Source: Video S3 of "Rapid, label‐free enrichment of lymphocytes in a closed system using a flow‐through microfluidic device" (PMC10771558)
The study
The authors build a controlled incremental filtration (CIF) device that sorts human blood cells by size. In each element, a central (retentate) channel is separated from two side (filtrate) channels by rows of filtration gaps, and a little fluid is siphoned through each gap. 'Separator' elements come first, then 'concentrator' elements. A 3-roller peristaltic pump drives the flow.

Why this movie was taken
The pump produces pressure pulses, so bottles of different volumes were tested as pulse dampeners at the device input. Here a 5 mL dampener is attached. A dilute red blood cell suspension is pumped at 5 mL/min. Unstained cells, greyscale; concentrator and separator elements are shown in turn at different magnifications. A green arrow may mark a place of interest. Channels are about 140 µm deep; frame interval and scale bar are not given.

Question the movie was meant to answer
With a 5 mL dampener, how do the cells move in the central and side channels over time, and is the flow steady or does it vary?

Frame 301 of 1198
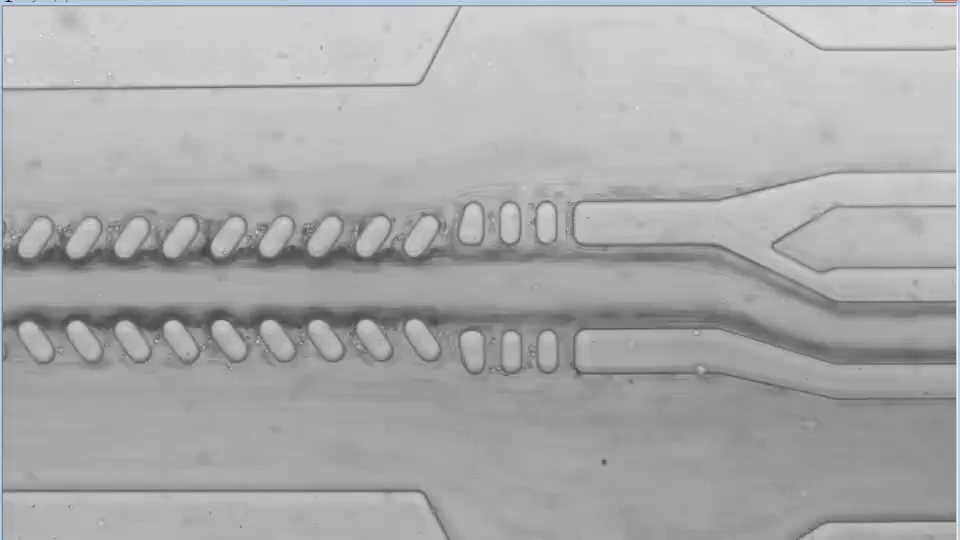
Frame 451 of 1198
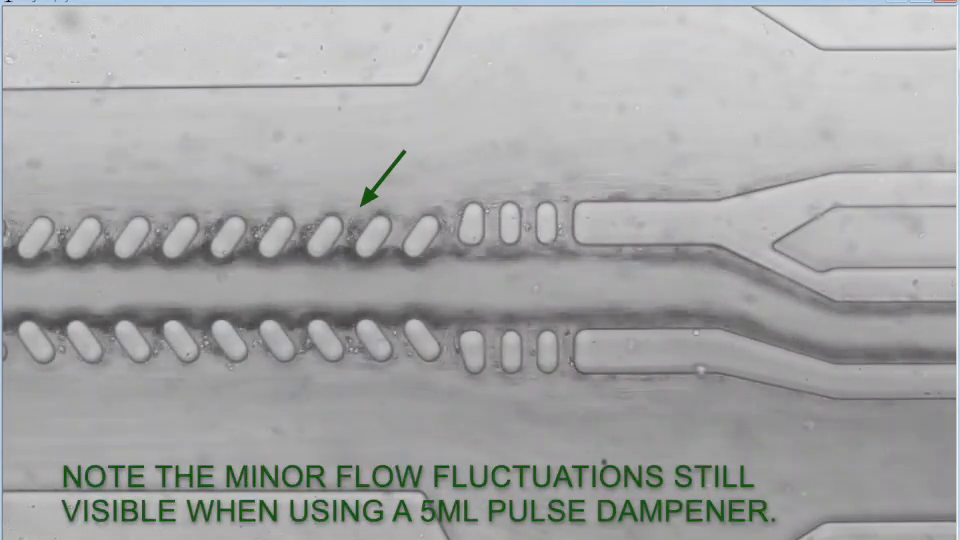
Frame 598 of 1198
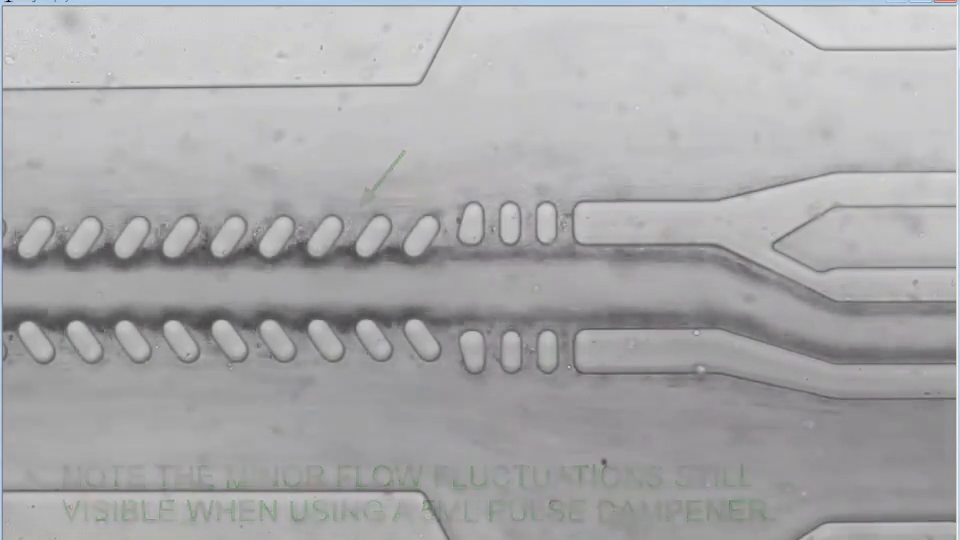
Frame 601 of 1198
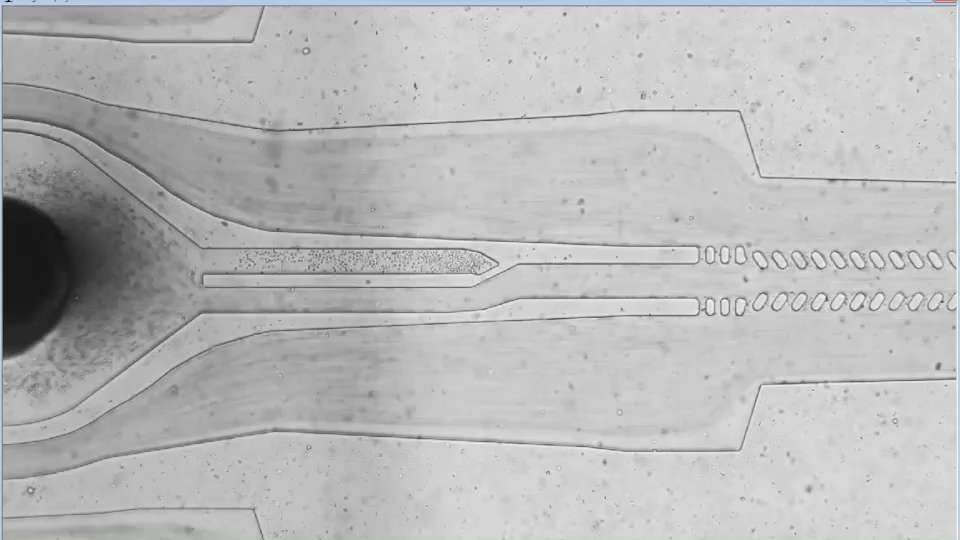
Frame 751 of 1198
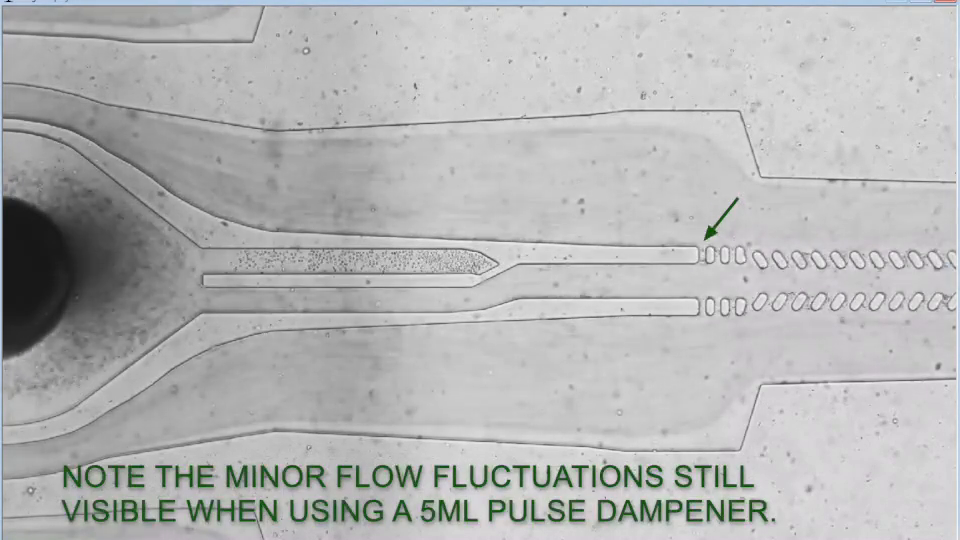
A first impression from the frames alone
Cell-filled gaps may mark the pump's slack phase rather than a surge. The notes read each gap filling as a brief rise in siphoned fluid. A competing reading is that total flow drops, so cells in the gaps blur less and stay longer. Two hints in the frames fit this: cells in the separator port cloud look more distinct at frames 616 and 650, close to gap filling, than at 685 and 719; and short wall dashes in the close separator view strengthen on roughly the gap beat. Short dashes are expected from slower cells. The outward march of darkening in the concentrator, and the outward shift of its bands, favour a real rise in the share drawn off. Both could hold if the central outlet slows more than the side outlets. The sampled frames do not settle the phase.

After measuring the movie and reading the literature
Middle stream briefly stalls as gaps fill
In close views of a blood-sorting chip with small pulse dampeners, all five clear moments when the middle stream nearly stopped fell as red cells were crowding into the side openings, although such stalls were caught in only about 5 of 17 pump beats and the cause was not tested.

What could not be tested comes first. There is no pressure record, flow reversal and velocity were not measured, and only every second or third frame was decoded. The cause of the behaviour below is therefore inferred.

The first reader asked whether cell-filled gaps mark slack flow or a surge. In the close separator view with a 5 mL dampener, the central channel at frames 979, 1011 and 1133 is packed with sharp, separate cells, while frames two before and after show only streaks. Image correlation along the flow falls from about 18 pixels to 4-8. All three frames lie on a steep rise of gap darkness (p=0.028). They are 3 of about 9 beats. With a 10 mL dampener, 2 of 3 flagged close-view frames show the same, in about 2 of 8 beats (p=0.052). So 5 of 5 clear close-view stalls fit, but most beats show none; stalls are either shorter than two frames or not present on every beat.

The wide separator views add little: one frame at 10 mL has short streaks, while the 5 mL frame 617 lies within the normal range. In the 5 mL concentrator, compact objects on the central walls lead gap filling in 8 of 9 cycles per wall, yet moving cell bands could cause this and the core shows no stall.

Side streaks in the six short-streak frames are within their usual range, 12 of 12. This excludes a side stop like the central one, not a modest slowing. Some side signals do vary with the beat in other clips.

The undamped movie cuts both ways. Its concentrator, in both beats inspected, shows sharp cells on the central walls while plumes leave sideways. Its separator stalls often, but only 3 of 8 stalls coincide with a gap rise (p=0.87), and its wide view flags none. The timing rule is therefore limited to the damped close separator views. With 30 mL no frame is flagged, as a dampener should give, but sampling makes this absence weak.

The reader's slack reading holds for the central stream at the caught moments. Slack of the whole device is not shown. A dip in drive with back-pressure in the thin retentate tubing would explain it; so would a pressure rise that diverts fluid into soft side channels.

The source reports outflow per pulse and damping by bottle size, not the stall or its timing. The nearest other paper opened, PMC8470376, dampens the same kind of pump for a spiral separator. What remains new is small: a brief near-stop of one stream in clips captioned as minor or further reduced fluctuations.

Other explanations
1. Surge of the whole device at gap filling: predicts long central streaks; 5 of 5 stall frames show short ones. About 0.07, for the caught events.
2. Whole-device slack, cells only blur less: side lengths stay in range 12 of 12, but this gauge was validated only on a near-stop of the central channel, so a modest side slowdown would escape it. Less blur may add to gap darkness. About 0.2.
3. A pressure rise diverts fluid into soft side channels and robs the centre: fits the same frames; needs a pressure trace. About 0.25.
4. More cells arriving rather than slower cells: does not explain a full channel of sharp cells that appears and vanishes within two frames either side with correlation length falling 2-4 fold. Under 0.03.
5. Compression or key-frame artefact: background has no 31-frame beat and the change is confined to one channel. Under 0.03.
6. Chance timing: eight flagged frames in four clips all have gap-rise percentile 0.81 or more, but two of the eight are not short-streak and the clip tests are p=0.028, 0.14, 0.052, 0.053. About 0.05.

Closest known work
Nearest: PMC10771558 (source, passages opened): same movies, outflow per pulse and damping by bottle size; left as new is only that caught central near-stops coincide with gap filling in the damped 10x separator. PMC8470376 (passages opened): spiral cell separator with air-buffer dampeners for peristaltic pumps; same problem and cure, no timing between streams in the passages read. PMC10914436 (opened): short note on reverse flow in roller pumps; supports backflow as known, not microfluidic and not a dip waveform. PMC10222968 (passages opened): peristaltic pump with pressure pulses, no flow split. PMC9376077 (opened, keyword search): earlier CIF device, no match for pulsation words. PMC10146691 (listing only): compliance of soft channels and tubing.

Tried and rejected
Went against or found nothing: side streak length over the beat, no reliable change; gradient anisotropy, weak; port cloud, no beat; separator 4x cycle peaks scattered (R=0.21) despite fold p=0.03; 10 mL 4x fold p=0.25; 5 mL concentrator central fold p=0.07, and core without stall. Side channels are not always steady: 10 mL upper side p=0.012 (peak after gap maximum), 5 mL concentrator lower side r=0.49 with gap darkness and cycle-peak p about 0.04, undamped sides p=0.015 and under 0.001. Undamped separator timing p=0.87 and undamped 4x none flagged. The 30 mL absence rests on every third frame, and 0 of about 9 beats is not clearly different from 2 of 8 at 10 mL. First spectral script gave no output, rerun as a check. Not run: reversal, velocimetry, S6. Literature searches found no matching stall.

